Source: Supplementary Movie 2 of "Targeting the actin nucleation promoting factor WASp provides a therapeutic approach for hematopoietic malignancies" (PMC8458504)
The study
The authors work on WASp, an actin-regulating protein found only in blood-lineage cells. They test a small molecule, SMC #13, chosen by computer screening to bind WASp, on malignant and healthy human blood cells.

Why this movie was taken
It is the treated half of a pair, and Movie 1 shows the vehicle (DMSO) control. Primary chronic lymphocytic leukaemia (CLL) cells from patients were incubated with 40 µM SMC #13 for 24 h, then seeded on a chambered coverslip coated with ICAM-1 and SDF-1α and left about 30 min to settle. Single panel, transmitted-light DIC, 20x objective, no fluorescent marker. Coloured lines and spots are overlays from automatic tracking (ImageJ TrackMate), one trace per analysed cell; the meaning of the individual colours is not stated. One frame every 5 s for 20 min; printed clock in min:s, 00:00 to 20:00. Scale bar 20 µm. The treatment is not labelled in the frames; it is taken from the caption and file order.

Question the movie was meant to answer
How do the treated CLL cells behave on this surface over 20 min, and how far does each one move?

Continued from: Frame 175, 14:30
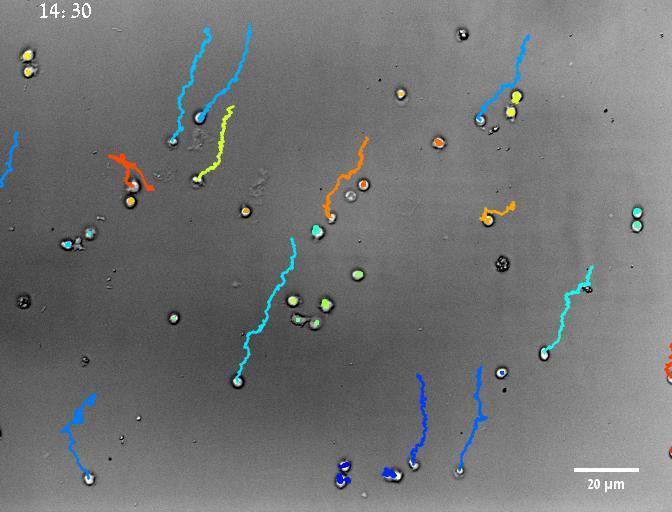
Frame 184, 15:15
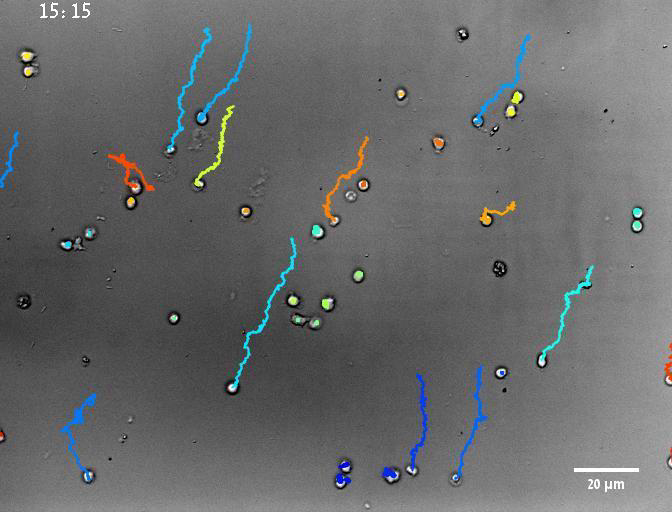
Loosely held cells are again being carried downward, and the evidence that they are passive gets a little stronger. The farthest traveller slides about 2.5 µm down and left over 45 s, still round. A faint debris patch above it, which cannot crawl, sinks nearly 4 µm, and the granular body also creeps about 1.5 µm downward. Several other compact travellers cover 2–3 µm the same way without a front. Flow still does not explain everything: the small traveller near the centre slips about 1 µm down and right. Near the top, the drifter that led in the first minutes still stays put, probably because of firmer grip, while its companion slides about 2.5 µm.

The pointed cell left of centre remains rounded beside its neighbour and shifts by less than 1 µm, so it has not rebuilt a front. The ragged cell at upper right of centre goes from nearly oval to angular, then to a wedge tapering downward, all in place. Its cortex therefore probably still assembles and contracts actin without turning that activity into travel.

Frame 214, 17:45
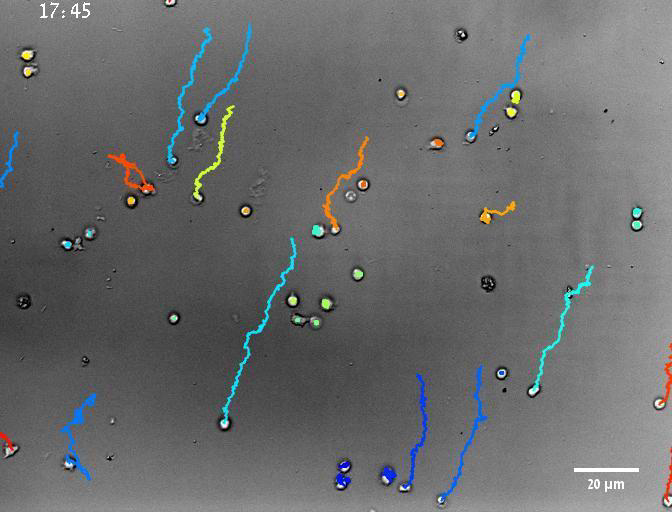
The drug-treated cells now show their clearest motility against the drift, although it remains confined to a few. The lower-left traveller, earlier suspected of being flow-carried, crosses about 9 µm up and left between roughly 15:35 and 17:15, then slips back about 2 µm with an irregular outline. A nearby free speck goes about as far left and rises briefly, so flow may supply the leftward part, but the 6 µm climb exceeds it and a neighbouring particle pair sinks; active crawling is now likelier. The pointed cell left of centre leaves its still neighbour, moves about 4 µm right by roughly 16:45 and stalls, ending within about 2 µm of where it began. It can therefore regain polarity without holding a direction, which leaves little net travel. A ragged, drawn-out cell entering at the left edge also moves right and down, possibly crawling.

Transport still dominates the longest tracks. The farthest traveller slides 11 µm and stays round, while the granular body goes about 6 µm the same way. The lower-right traveller moves nearly 10 µm as an oval that tilts; rolling or weak crawling are both possible.

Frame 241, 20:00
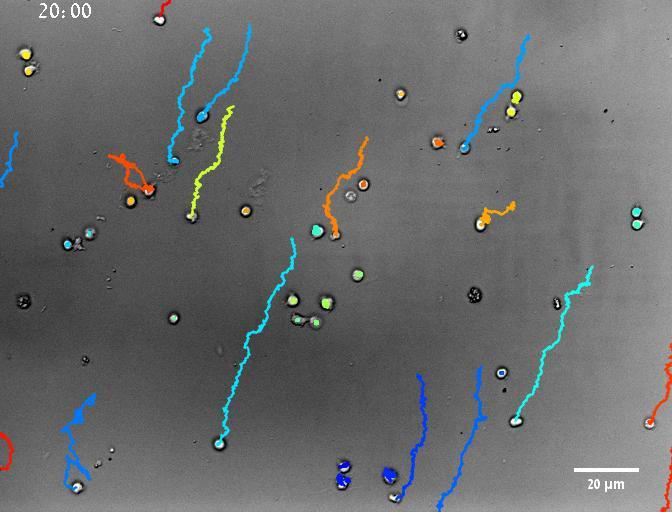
Treated CLL cells end the movie mostly anchored, with loosely held ones still carried downward. The lower-right traveller slides about 11 µm as a small oval without a visible leading edge, and the farthest about 6 µm; the granular body moves roughly 5 µm the same way. Flow therefore probably supplies much of the longest tracks, although faster cells could add some crawling. The second drifter near the top now barely moves, so a second cell has settled there.

The lower-left traveller reverses, going about 7 µm downward by 19:15 while a nearby free speck sinks about half as far, which fits drift; its later 3 µm shift rightward leaves room for active steering. The ragged cell at the left edge turns back and leaves the field. The cell beside the granular body slips about 2–3 µm, mainly between 18:50 and 19:15, then holds as a smooth oval. The pointed cell left of centre hardly travels.

Over 20 min, about two-thirds of the cells ended within their own diameter of where they began, while the farthest covered nearly 70 µm net. Cortical activity persisted but rarely became sustained travel. That fits impaired WASp-driven motility without proving it: weak adhesion or poor viability could contribute, and only the DMSO control can isolate the drug's effect.

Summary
CLL cells on ICAM-1 and SDF-1α should crawl when CXCR4 signalling polarises them, LFA-1 grips the surface, and WASp and Arp2/3 build an actin front while myosin retracts the rear. After SMC #13, this system rarely became coordinated. At 00:00 most cells were compact and round. About two-thirds (roughly 24 of 37) stayed within about a cell diameter through 20:00. Some of these repeatedly extended and withdrew projections, clearly at 02:05–02:10, so cortical remodelling continued.

The pointed cell left of centre was the best crawler. It ran up and left from about 04:25, stalled by 06:30, moved left again at 08:30–09:05, reversed by about 7 µm from 09:45, and finished about 1 µm from its start after wandering up to 16 µm away. The lower-left traveller climbed about 6 µm against the drift between 15:35 and 17:15, then fell back.

About ten compact cells moved mainly downward without stable fronts. Debris and the granular body moved the same way, so flow probably carried much of this displacement.

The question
The movie answers this partly. It shows clearly that most treated cells remain on the spot: the 00:00 and 20:00 frames give net shifts below about a cell diameter for roughly two-thirds. The travellers mostly cover about 30–55 µm net, and the farthest 67 µm. The cell beside the granular body covers only about 12 µm, and some tracks are cut off by the field edge.

Distance is not active motility here, because the granular body itself shifts about 30 µm. The paired DMSO movie looks very different: about two-thirds of its cells (33 of 49) move more than 10 µm, against 12 of 37 here. That supports reduced displacement after the drug. Yet nearly all those control cells head the same way as free particles in their field, so drift probably adds to both movies. The comparison, of one field each, therefore fits reduced WASp-driven migration but does not separate crawling from transport, adhesion or viability, and it does not show that WASp is the target responsible.

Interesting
First, the pointed cell retains intermittent motility but loses direction. In WASp-deficient macrophages, protrusions still point toward a chemoattractant but fail to persist (PMC3261183), which resembles this behaviour. The cell may also have residual WASp activity, use formins or N-WASP, which is coexpressed with WASp in immune cells (PMC3818172), or have responded less to the drug. I am fairly sure it crawls, but unsure why. Imaging F-actin and myosin live, then adding Arp2/3 or formin inhibitors, would separate these routes.

Second, grip varies between cells and over time. Two drifters near the top arrest, one after about 09:45 and the other after about 17:15, while others slide on. The first stops just above a fixed patch of debris. Changing LFA-1 affinity, snagging on such remnants or uneven flow could each explain this. I am moderately confident that drift contributes and less so that integrins explain the arrest. Controlled shear, co-seeded inert beads, LFA-1 blockade and activation-specific antibodies would test it.

Third, the clear touching pairs at 00:00 stay together and anchored to 20:00, whereas many single cells travel. Cell–cell adhesion might stabilise attachment, or firmly stuck cells might simply include pairs. The pattern is clear but the sample is small. Comparing singles and pairs across drug and control, with viability dye and blocking antibodies, would help.

